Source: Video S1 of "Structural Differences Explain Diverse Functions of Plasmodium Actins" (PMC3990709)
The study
The authors compare Plasmodium actin I and actin II by crystallography, electron microscopy and biochemistry, and use genetically modified Plasmodium berghei, a malaria parasite grown in mice, to test what each actin does in male gametogenesis. Their quantitative readout is the exflagellation assay: blood from an infected mouse is diluted in exflagellation medium, incubated for 10–20 min at 292 K (19 °C), and events are counted under a light microscope.

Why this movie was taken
It illustrates the kind of event scored in that assay, in a male gametocyte. It is a single-panel, greyscale light-microscope movie with no fluorescent marker described. Strain and genotype are not stated for this movie, nor is the time since activation. Images were taken at 1 frame per second; the printed clock runs from 00:00 to 01:39 (100 frames). Scale bar 10 µm.

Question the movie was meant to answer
What does a male gametocyte undergoing exflagellation look like under the light microscope, and what moves, where and how, over this period?

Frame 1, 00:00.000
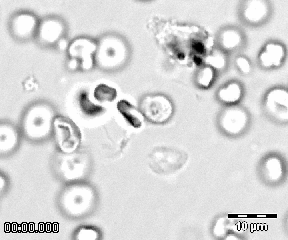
Mouse red cells surround *Plasmodium berghei* sexual stages in this wet mount. In other work, cooling, raised pH and xanthurenic acid activate the male gametocyte through cGMP and calcium signalling. Within roughly 10–15 minutes it replicates its genome three times, assembles eight axonemes in its cytoplasm and escapes its vacuole and host red cell. Dynein-driven, microtubule-based beating then pulls out up to eight thin, flagellum-like gametes, each carrying a haploid genome. Actin does not power that beat, but earlier knockout work found actin II necessary for male gametogenesis, including escape from the host cell. The assay therefore asks whether the whole sequence reaches visible beating; it cannot by itself say which step an actin mutation blocks.

Here exflagellation may already have begun. Faint, curved threads lie in the plasma just below the central group of dark, distorted cells, as expected for emerging or shed male gametes, though a still image cannot show beating or attachment. The parent gametocyte is uncertain: it could lie in that group, while the granular body with dense black inclusions, perhaps haemozoin, could be another parasite, a pigment-laden leukocyte or a cell clump. Many red cells remain round, and others are indented or crenated, which need not reflect parasite action. Tugging of neighbouring cells would help locate the active gametocyte.

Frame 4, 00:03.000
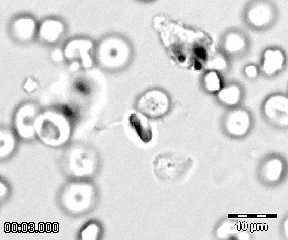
Exflagellation is probably under way: flexible threads are changing course within seconds, as beating male gametes would, and nearby red cells are being turned. One thread beside the dark elongated cell swings from trailing downward to reaching sideways toward the other dark cells. The elongated cell itself rotates, while the indented red cell to its left flips from an oval to a rounder view. The paired dark cells blur and shift, probably tilting or lifting out of focus. Such uneven motion suggests local pulling by adherent gametes or the flow they drive, although one frame per second cannot resolve the beat and drift also contributes.

The earlier focus on the dark group now looks doubtful: these are probably red cells turned on edge. The speckled round cell touching the elongated one is a better gametocyte candidate, since its grains could be haemozoin and faint threads appear on different sides of it, but no thread can be traced to its surface.

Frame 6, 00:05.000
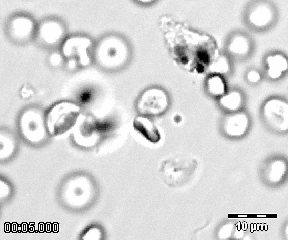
The male gametes are now visibly doing mechanical work on neighbouring cells. The red cell below the dark group breaks contact with its partner and jumps about 5 µm up into the group, mostly within the last second. In that same second the dark pair splits: its lower body, partly hidden by the indented cell a moment before, sweeps about 8 µm down and toward the elongated cell, while its upper body shifts only about 2 µm. The red cell's former partner moves about 1 µm, so bulk flow alone cannot explain jumps in such different directions. The indented cell turns from a face-on to a folded, oblique view. A gamete probably sticks to these membranes while its axoneme bends, towing and rolling cells, though local flow could contribute.

A wavy thread briefly spans the gap between the elongated cell and this group, then is lost to view, as expected if it whips out of focus. Another thread appears far below, near the lower-right red cells, possibly a free gamete.

The speckled cell barely moves, which weakens my earlier suggestion that it is the parent. The gametocyte may instead lie within the disturbed group, partly out of focus. The smaller shifts of the granular body and its neighbours look like shared drift.

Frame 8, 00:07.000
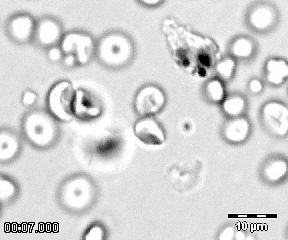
The beating gametes are pulling the cluster apart, with cells driven in opposite directions. The red cell that jumped into the dark group travels about 6 µm further up, mostly in the first second, and presses against the folded cell, which also rises and turns. Meanwhile the lower dark, blurred body moves about 4 µm the other way and stays above or below the focal plane. Neighbouring cells shift much less, so shared drift cannot explain this separation; adhesion to flexing gametes probably does, helped by local flow.

A thread briefly reaches from the lower dark body toward the elongated cell, then a short segment shows on that body's opposite side. That makes this body a better candidate for the parent gametocyte than a mere red cell on edge, though no attachment is resolved. The elongated cell rolls from narrow to broad, supporting its reading as a red cell seen edge-on. The distant thread near the lower-right cells has gone from view, consistent with a free gamete swimming off or leaving focus.

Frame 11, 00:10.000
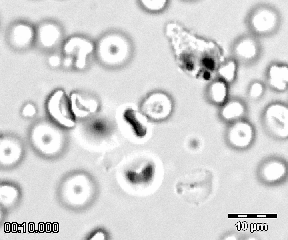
The gametes keep scattering the cluster, and the cells' movement slows over these three seconds. The lower dark body travels about 9 µm away from the folded cell, about half of that in the first second. At this scale viscosity stops a cell almost as soon as force ends, so the slowing suggests that towing weakened or the gamete let go. The upper body of the original dark pair, which had come to lie over the red cell that jumped, slides off it by about 5 µm and then nearly stops. The jumped red cell itself stays against the folded cell, so the two now form a folded pair.

The lower dark body sharpens into a cup-like, two-lobed form, resembling a tilted, indented red cell, so I now doubt it as the parent gametocyte. The elongated cell turns fully edge-on, showing the dumbbell profile of a biconcave disc.

Short, wavy thread segments change place each second in the gap between the separating cells, consistent with gametes still beating there. The parent remains unidentified. The pale, empty-looking cell nearby also shifts, perhaps a lysed red-cell ghost carried by local flow.

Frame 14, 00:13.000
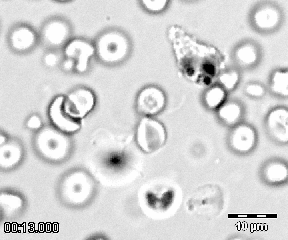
The gametes keep hauling cells about, and the pause near ten seconds was brief, so my idea that towing had weakened or a gamete had let go now looks doubtful. The blurred body that slid off the folded pair creeps about 1 µm in the first second, then moves about 4 µm in each of the next two, first downward and then veering right. Abrupt speeding and turning suit a pull from beating gametes better than steady flow.

Kinked threads now lie along that body's upper margin, reaching toward the formerly edge-on red cell, which flips to an oblique view and swings beneath the speckled cell. The blurred body could therefore be a towed red cell or the parent gametocyte itself; defocus hides any attachment.

The two-lobed cell travels about 2 µm each second, with the ghost following the same way more slowly, so local flow probably contributes there. A faint curved thread beyond the speckled cell suggests another gamete, possibly free.

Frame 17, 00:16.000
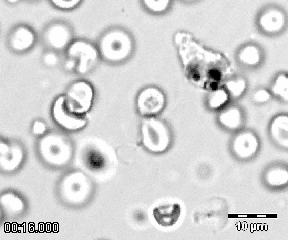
The gametes keep the blurred cell on a changing course: it moves down about 2 µm, turns, then travels about 3 µm up and left in the last second, toward two nearly stationary red cells. It also sharpens, blurs and sharpens again, so it is probably tilting or bobbing through the focal plane. Reversals like these again favour tugging over steady flow.

Threads stay close to it. At 15 seconds a strand lies between this cell and a small dark dot near the oblique red cell; a second later the dot touches that red cell and a fine loop spans much of the gap. A gamete may be bridging the two cells, with the dot a kinked stretch of it or a bit of residual cytoplasm. This modestly strengthens the blurred cell as the parent, though no attachment resolves.

The two-lobed cell slows to about 1 µm per second, roughly matching the ghost, and shows a clearer cup shape, consistent with a red cell now mainly drifting.

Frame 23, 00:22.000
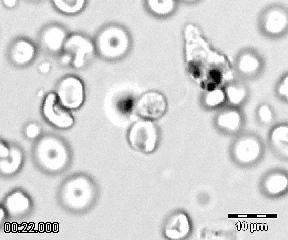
The gametes now throw the blurred cell around a loop. It travels about 8 µm up to touch the folded pair, 7 µm up and right, then 7 µm back down toward the speckled cell, each in one second. It slows, then moves about 4 µm up against the speckled cell. Its deep blurring and later sharpening suggest that it is also lifted or pushed through the focal plane. Such reversals, while the folded pair stays almost in place, again favour intermittent pulling by adherent gametes.

My leaning toward the blurred cell as the parent now looks less secure: after its first leap, kinked threads remain in the gap it left. Threads then appear beside, above and beyond the speckled cell, whose grains could be haemozoin, reviving it as a candidate, although no attachment resolves. The oblique red cell beneath it slides about 2–3 µm and rolls. The two-lobed cell turns to a paler view as it drifts with the ghost, as expected for a tumbling red cell.

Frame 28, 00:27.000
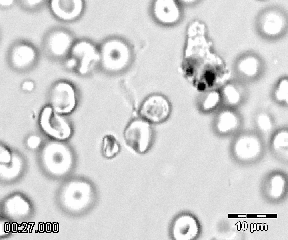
The beating now centres on the speckled cell and the red cell beneath it, and the blurred cell leaves that site without visible threads. From the second second on, a short thread lies along the speckled cell's near margin. By 27 seconds a wavy strand, possibly two, reaches about 7 µm into the plasma from the junction of the two cells. This recurrence over several seconds strengthens the speckled cell as the parent gametocyte. Gametes merely stuck to that junction would look similar, since the bases are unresolved.

The blurred cell travels about 9 µm away in a smooth arc at 2–3 µm per second, without the earlier leaps, while coming into focus as a compact, irregular body smaller than most red cells. It has probably lost most of its pull and is settling and drifting, though neighbours shift less, so an unseen gamete or local flow may still move it. My earlier suggestion that it was the parent now looks unlikely. Another faint strand beside the round red cell further up could be a freed gamete.

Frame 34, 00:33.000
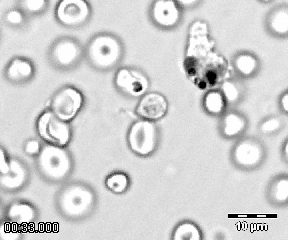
The male gametes now pull a neighbouring red cell toward the speckled cell, which strengthens the case for the speckled cell as the parent gametocyte. Through 28–29 seconds a wavy strand still projects from its junction with the lower red cell, reaching about 7 µm toward the upper group. A lobed cell then leaves that group, jumping about 7 µm in one second and roughly 3–4 µm in the next. It slows, and by 33 seconds meets the speckled cell. A short strand spans the narrowing gap at 31–32 seconds, so a bending gamete stuck to both probably towed it, though neither attachment resolves. In other work, such adhesion gathers red cells into "exflagellation centres".

The captured cell turns to reveal a compact dark inclusion, perhaps haemozoin in another infected cell, or an attached particle or fold. The red cell below rolls while the speckled cell barely moves.

The small irregular body moves only about 1 µm per second while tumbling, fitting release and drift.

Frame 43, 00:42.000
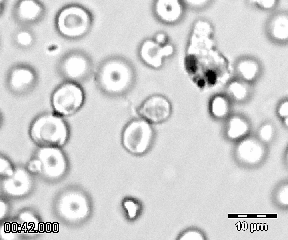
The speckled cell is now the strongest candidate for the parent gametocyte: a wavy strand keeps projecting from its junction with the lower red cell, and its near margin is drawn to a point where the strand begins. That suggests a gamete still anchored to, or pulling on, this cell, though the base is unresolved. The strand reaches about 10 µm toward the left-hand red cells at 36 seconds, then swings upward. As it does, the dimpled red cell above starts moving at about 1.5 µm per second, covering some 5 µm, well beyond the roughly 2 µm shift of distant neighbours. The red cell next to it follows by nearly 3 µm, so contact or local flow may help. The strand's tip ends near the dimpled cell's rim, so adhesion and towing are likely. Faint threads elsewhere suggest at least one more gamete.

The captured lobed cell escapes, moving 2.5 µm in the first second, then intermittently. Its dark inclusion becomes a pale, rounded body at its edge, so my haemozoin suggestion now looks wrong; a bleb or attached particle fits better.

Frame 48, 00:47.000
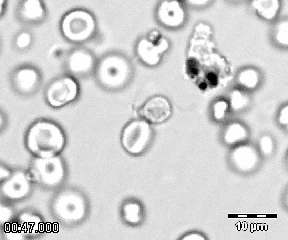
The beating gamete keeps probing the plasma from the speckled cell but no longer tows anything obvious. The strand stays rooted near that cell's pointed margin: it extends toward the dimpled red cell at 43 seconds, stretches about 7–8 µm to end near its rim at 45, then shows only as a short, kinked piece by 47, probably bending or whipping out of focus. The return to one base further supports the speckled cell as the parent, and its granules remain consistent with haemozoin. At 47 seconds a faint curved thread also lies on the cell's far side, toward the granular body, so a second or a free gamete may be near.

The dimpled cell shifts only about 1 µm, like its neighbours, so the strand has probably lost or not re-formed firm adhesion. The speckled cell and the red cell below it barely move, perhaps stuck to the glass. The two touching red cells to the left part gradually by about 2.5 µm, without a visible strand, so the cause is unclear.

The lobed cell's rounded body darkens again; its earlier paleness may have reflected tilt or focus and cannot rule out pigment.

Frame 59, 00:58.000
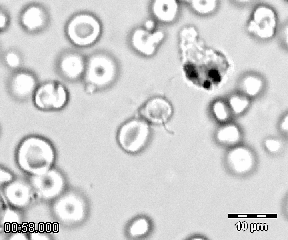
Gametes now reach out on several sides of the pair in turn. Through 56 seconds, kinked threads keep returning to the speckled cell's pointed margin, mostly short but stretching about 6 µm toward the dimpled and lobed cells at 50 seconds, which fits continued beating of an anchored gamete. At 49 seconds a curved thread about 5 µm long also extends from the partner red cell's far end. By 58 seconds no clear thread projects at the point; instead a curved strand crosses the speckled cell's far margin and extends about 3 µm, with fainter segments on the side facing the granular body. These may belong to several gametes, as expected of the parent, or to one long gamete that shifts across the pair, so "one base" in my last note was too simple.

The speckled cell and its partner hardly move, and no towing is evident. Meanwhile three small particles, perhaps platelets or debris, travel the same way at about 1 µm per second, passing over or under red cells. Such parallel motion indicates gentle flow, which probably also carries the red cells that drift 2–4 µm. Their dark-to-pale changes show that focus can explain the lobed cell's changing body, pale again here.

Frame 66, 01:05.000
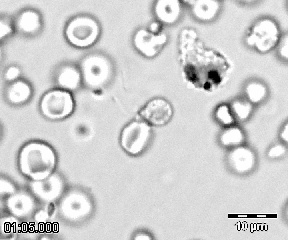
At least two male gametes probably beat around the speckled cell now. The strand across its far margin is gone within a second, and by 60 seconds a long curved thread lies in the plasma between the partner and the left-hand red cells. At 61 seconds threads show in three places at once: below the dimpled red cell, at the pointed margin, and beyond the speckled cell toward the lobed cell. Their outer ends lie about 20 µm apart, more than the roughly 16 µm average axoneme of a *P. berghei* male gamete (PMC10719364). At 62–63 seconds a thread curves along the dimpled cell's lower edge, and by 65 a strand reaches about 6 µm from near the pointed margin, with another faint segment beyond it. The repeated return there still favours the speckled cell as parent.

Nearby motion is no longer parallel, so the gentle flow I inferred cannot explain all of it. One particle leaves the dimpled cell and drifts about 8 µm, slowing at the end, while another crosses from the indented cell to the dimpled cell's lower edge, covering 3–4 µm in the last second. The latter ends near a thread, so a gamete may have dragged or stirred it, though no attachment shows. The speckled cell and its partner barely move.

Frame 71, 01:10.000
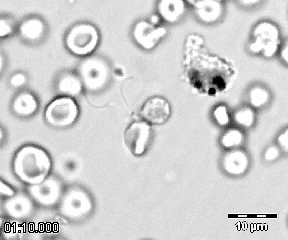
At least two male gametes keep beating, mostly between the speckled cell and the dimpled red cell. By 70 seconds two separate curved threads are in focus there: one, about 6 µm long, curves below the dimpled cell, and the other, about 8 µm, rises from near the speckled cell's pointed margin. From 67 to 69 seconds a faint, nearly straight strand up to about 4 µm long also shows beyond the partner red cell's far end, so beating is not confined to the pointed side. No base is resolved, but the parent candidate still stands.

The dark particle beside the dimpled cell moves about 3 µm in each of the first two seconds, rounds that cell's edge, then almost stops. Another particle nearby drifts the opposite way at roughly 1–2 µm per second, so uniform flow cannot carry both. This supports local stirring or dragging by gametes, although no attachment shows.

The partner rolls in the last second while staying against the speckled cell, which barely moves; a gamete at their junction probably pushed or tugged it. The cells below the granular body only shift and tilt slightly, with no threads visible.

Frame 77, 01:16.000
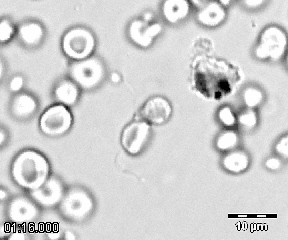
Male gametes are now beating clearly at both ends of the pair, which strengthens the case for at least two. At 71–73 seconds threads appear mainly on the pointed side, and at 74 seconds others curve above the speckled cell. A short strand shows again at the partner's far end at 75 seconds, and by 76 a curved thread about 9 µm long lies beyond it, while another remains near the dimpled cell. The outer ends of these two threads lie about 21 µm apart, too far for one *P. berghei* gamete of average length. The lower gamete may pass under the partner from the junction or be free, since its base is unresolved.

The pair stays put, so the beating produces little net pull. The particle beside the dimpled cell wanders only 1–2 µm, which suggests weak stirring. The granular body's upper lobe fades as the body shifts about 1.5 µm, which could be tilt, focus or reshaping by a leukocyte.

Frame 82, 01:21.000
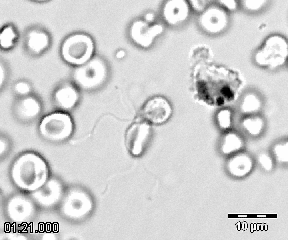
At least three male gametes now appear to beat around the speckled cell and its partner, strengthening the case for exflagellation of a multi-gamete parent. By 81 seconds two threads converge on the pointed margin: one rises about 6–8 µm, while the other runs in waves some 16–17 µm to the left-hand red cell, about a full gamete length (mean near 16 µm, PMC10719364). Successive bends along it fit a dynein-driven axoneme. The long thread had shown partly at 77 seconds, then only as fragments, so gametes bend in and out of focus.

Two further strands, about 10 and 8 µm long, diverge from the partner's far end at 81 seconds, as a similar pair did at 79; together they exceed one average gamete, so two are likely, though one bent one is possible. The partner narrows and points where they begin, perhaps by rolling or being pulled. Reaching there from the junction would add about 8 µm to each, making 16–18 µm, at or just beyond a full gamete. They could therefore pass beneath the partner from the parent candidate, or belong to gametes stuck to the partner.

The pair stays put, perhaps because opposing pulls partly cancel or it is stuck to glass. Cells beneath the granular body drift about 1–2 µm and rearrange without visible threads.

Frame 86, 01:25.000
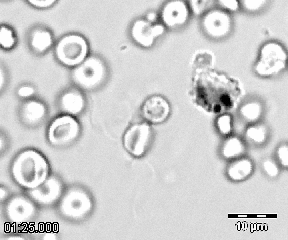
The speckled cell rounds up while male gametes keep beating around the pair. Its pointed margin, drawn out to nearly 4 µm from the cell's centre at 81 seconds, recoils to about 3 µm by 83 and stays rounded, leaving a dim wisp at the junction. A gamete anchored to or pulling on that margin has probably slackened or come free, though the point could have tipped out of focus. The long thread folds into short kinked loops within a second. A thread about 10 µm long at 84 seconds, and one about 11 µm long at 85, then link the partner's near margin with the plasma toward the left-hand red cells, so their bases could lie there or, hidden, at the junction.

Beyond the partner, two strands at 82–83 seconds, about 8 and 11 µm long at 82, together exceed one gamete, so my count of at least three probably holds. The S-shaped thread at 84–85 could be one of them.

The partner rolls from narrow and pointed to broader, so its tip probably reflected orientation. The left-hand red cells shift about 2 µm, including some without visible threads, which argues for drift over towing; the pair's near-immobility again suggests it is stuck to glass. The granular body's upper lobe sharpens again, so tilt or focus probably explains its earlier fading.

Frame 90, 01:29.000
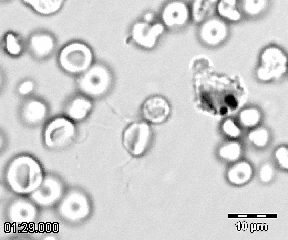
The male gametes keep beating from both ends of the pair and change shape every second. Near the speckled cell, a nearly straight thread about 9–10 µm long runs from beside the junction toward the left-hand red cells at 87 seconds. By 89, one strand reaches up toward those cells while another faint one curves below it, ending in a loop by the folded red cell. Two gametes are likely there. The speckled cell stays rounded, so these threads can be traced only to the junction and the partner's edge, not to the cell itself.

Beyond the partner, a short strand and a hooked thread at 86 could be one gamete partly in focus; by 89 two strands seem to diverge from its tip.

The small red cell nearest the left-hand threads rolls to show a notched margin. A gamete may be nudging it, but it moves only about 2 µm, much like its neighbours. Elsewhere a dark particle, possibly a platelet, meets the lobed red cell and stays, suggesting adhesion without any visible thread.

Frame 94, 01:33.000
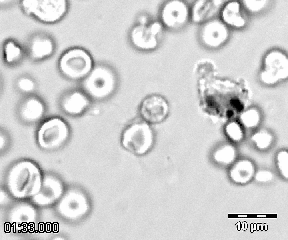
The male gametes are still beating at the pair, but most of their length leaves focus by 93 seconds. At 90 seconds a wavy strand runs about 11–14 µm out from the partner's far end, close to a full gamete length, so the two strands I saw diverging there at 89 may belong to one bent gamete. It has little length left to reach back under the partner to the junction, so this gamete is probably stuck to the partner or free. Only faint pieces remain over the next two seconds, and by 93 just a short curved stretch clearly shows, at the speckled cell's junction with its partner. The gametes could have beaten out of the focal plane or swum off; no release is visible.

The partner rolls to a broader view without leaving the speckled cell, perhaps turned by gametes at its margin. The left-hand red cells tilt and separate by only 1–2 µm, which drift could explain. A small particle settles beside one of them, possibly near a faint thread.

The dark particle at the lobed cell is lost to view by 90 seconds, so my suggestion that it had adhered there is unsupported.

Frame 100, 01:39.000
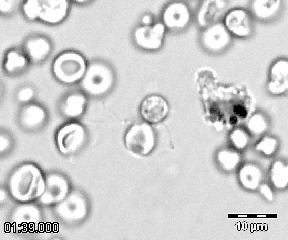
At least three male gametes probably still beat around the pair, so most of those lost at 93 seconds had left focus rather than swum off. By 96 seconds two threads, one about 9 µm long, spread toward the left-hand red cells while another lies on the opposite side. That one runs about 10 µm from the junction, past the partner's flank, to a dark-tipped end. Gametes at the junction can therefore sweep around the partner, which keeps the speckled cell as the best parent candidate, although the strand at 90 seconds looked too long to start there, so some gametes may be stuck to the partner. The tip then draws in about 4 µm over four seconds.

Towing resumes: an oval red cell moves about 4 µm toward the pair, almost half in the last second, and rolls narrow as a thread reaches its edge. Its neighbours barely move or shift away, so gamete adhesion is likelier than drift.

The movie ends with exflagellation ongoing and no complete gamete release established.

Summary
A male gametocyte turns activation into motility: in other work it replicates its DNA, assembles axonemes in its cytoplasm, leaves its host cell and extrudes up to eight gametes driven by dynein and microtubules. This movie joins the process with threads already outside cells at 0 s. From 3 to 22 s, beating gametes scatter a red-cell cluster, with single cells jumping about 5–8 µm in a second and reversing direction, which favours intermittent adhesion and pulling over steady flow. From 27 s, threads recur at the junction of a speckled cell and a red cell, making the speckled cell the likely parent. A lobed cell is drawn in at 28–33 s and escapes by 42 s. From 47 to 93 s, gametes keep bending with little clear towing; threads show briefly beyond the partner cell at 49 and 67–69 s, and often from 75 s. At least two gametes probably beat there by 61 s, and at least three by 81 s and again by 96 s. At 81–83 s the speckled cell's drawn-out margin recoils and the cell stays round, as if a pull on it had eased. An oval red cell is drawn in by about 4 µm at the end. No gamete release is established.

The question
The movie answers it partly. Exflagellation appears as thin, flexible threads, up to about 16–17 µm long, that change shape every second around a nearly stationary, granular parent candidate, and as neighbouring red cells that are towed and rolled. Cell movement is clearest at 3–22 and 28–33 s, a strand at the candidate's pointed margin at 36–47 s, and several threads at 61, 76, 81–83 and 96–99 s. The parent's identity, thread bases and gamete number remain uncertain; the longest strands beyond the partner seem too long to start at the junction. One frame per second cannot resolve the beat, and emergence from the host cell, any complete release and time since activation are not shown. With genotype unstated, the movie cannot separate the roles of the two actins.

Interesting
1. Towing is intermittent and mostly weaker after 33 s. Gametes may repeatedly bind and lose red cells, or fewer cells may remain within reach. I am fairly confident of the change, but not its cause. High-speed imaging with sialidase-treated red cells, or with inert beads as a flow control, could separate adhesion from stirring.

2. The speckled cell stays within about 2 µm from 22 s to the end, with its partner beside it, although threads beat on both sides. They may be stuck to glass, or opposing pulls may cancel. The immobility is clear, the cause a guess. Non-adhesive coverslips with a membrane label and labelled tubulin would test this, locate the gamete bases and show whether the recoil at 81–83 s marks a gamete coming free.

3. The granular body with black inclusions changes outline, with its upper lobe elongated at 42 s, compact and faint at 76 s and a small, sharper knob on a squarer body at 99 s. It could be a haemozoin-laden leukocyte reshaping, though tilt or focus may explain it; confidence is low. Polarised light, CD45 and DNA labels, and z-stacks would help.

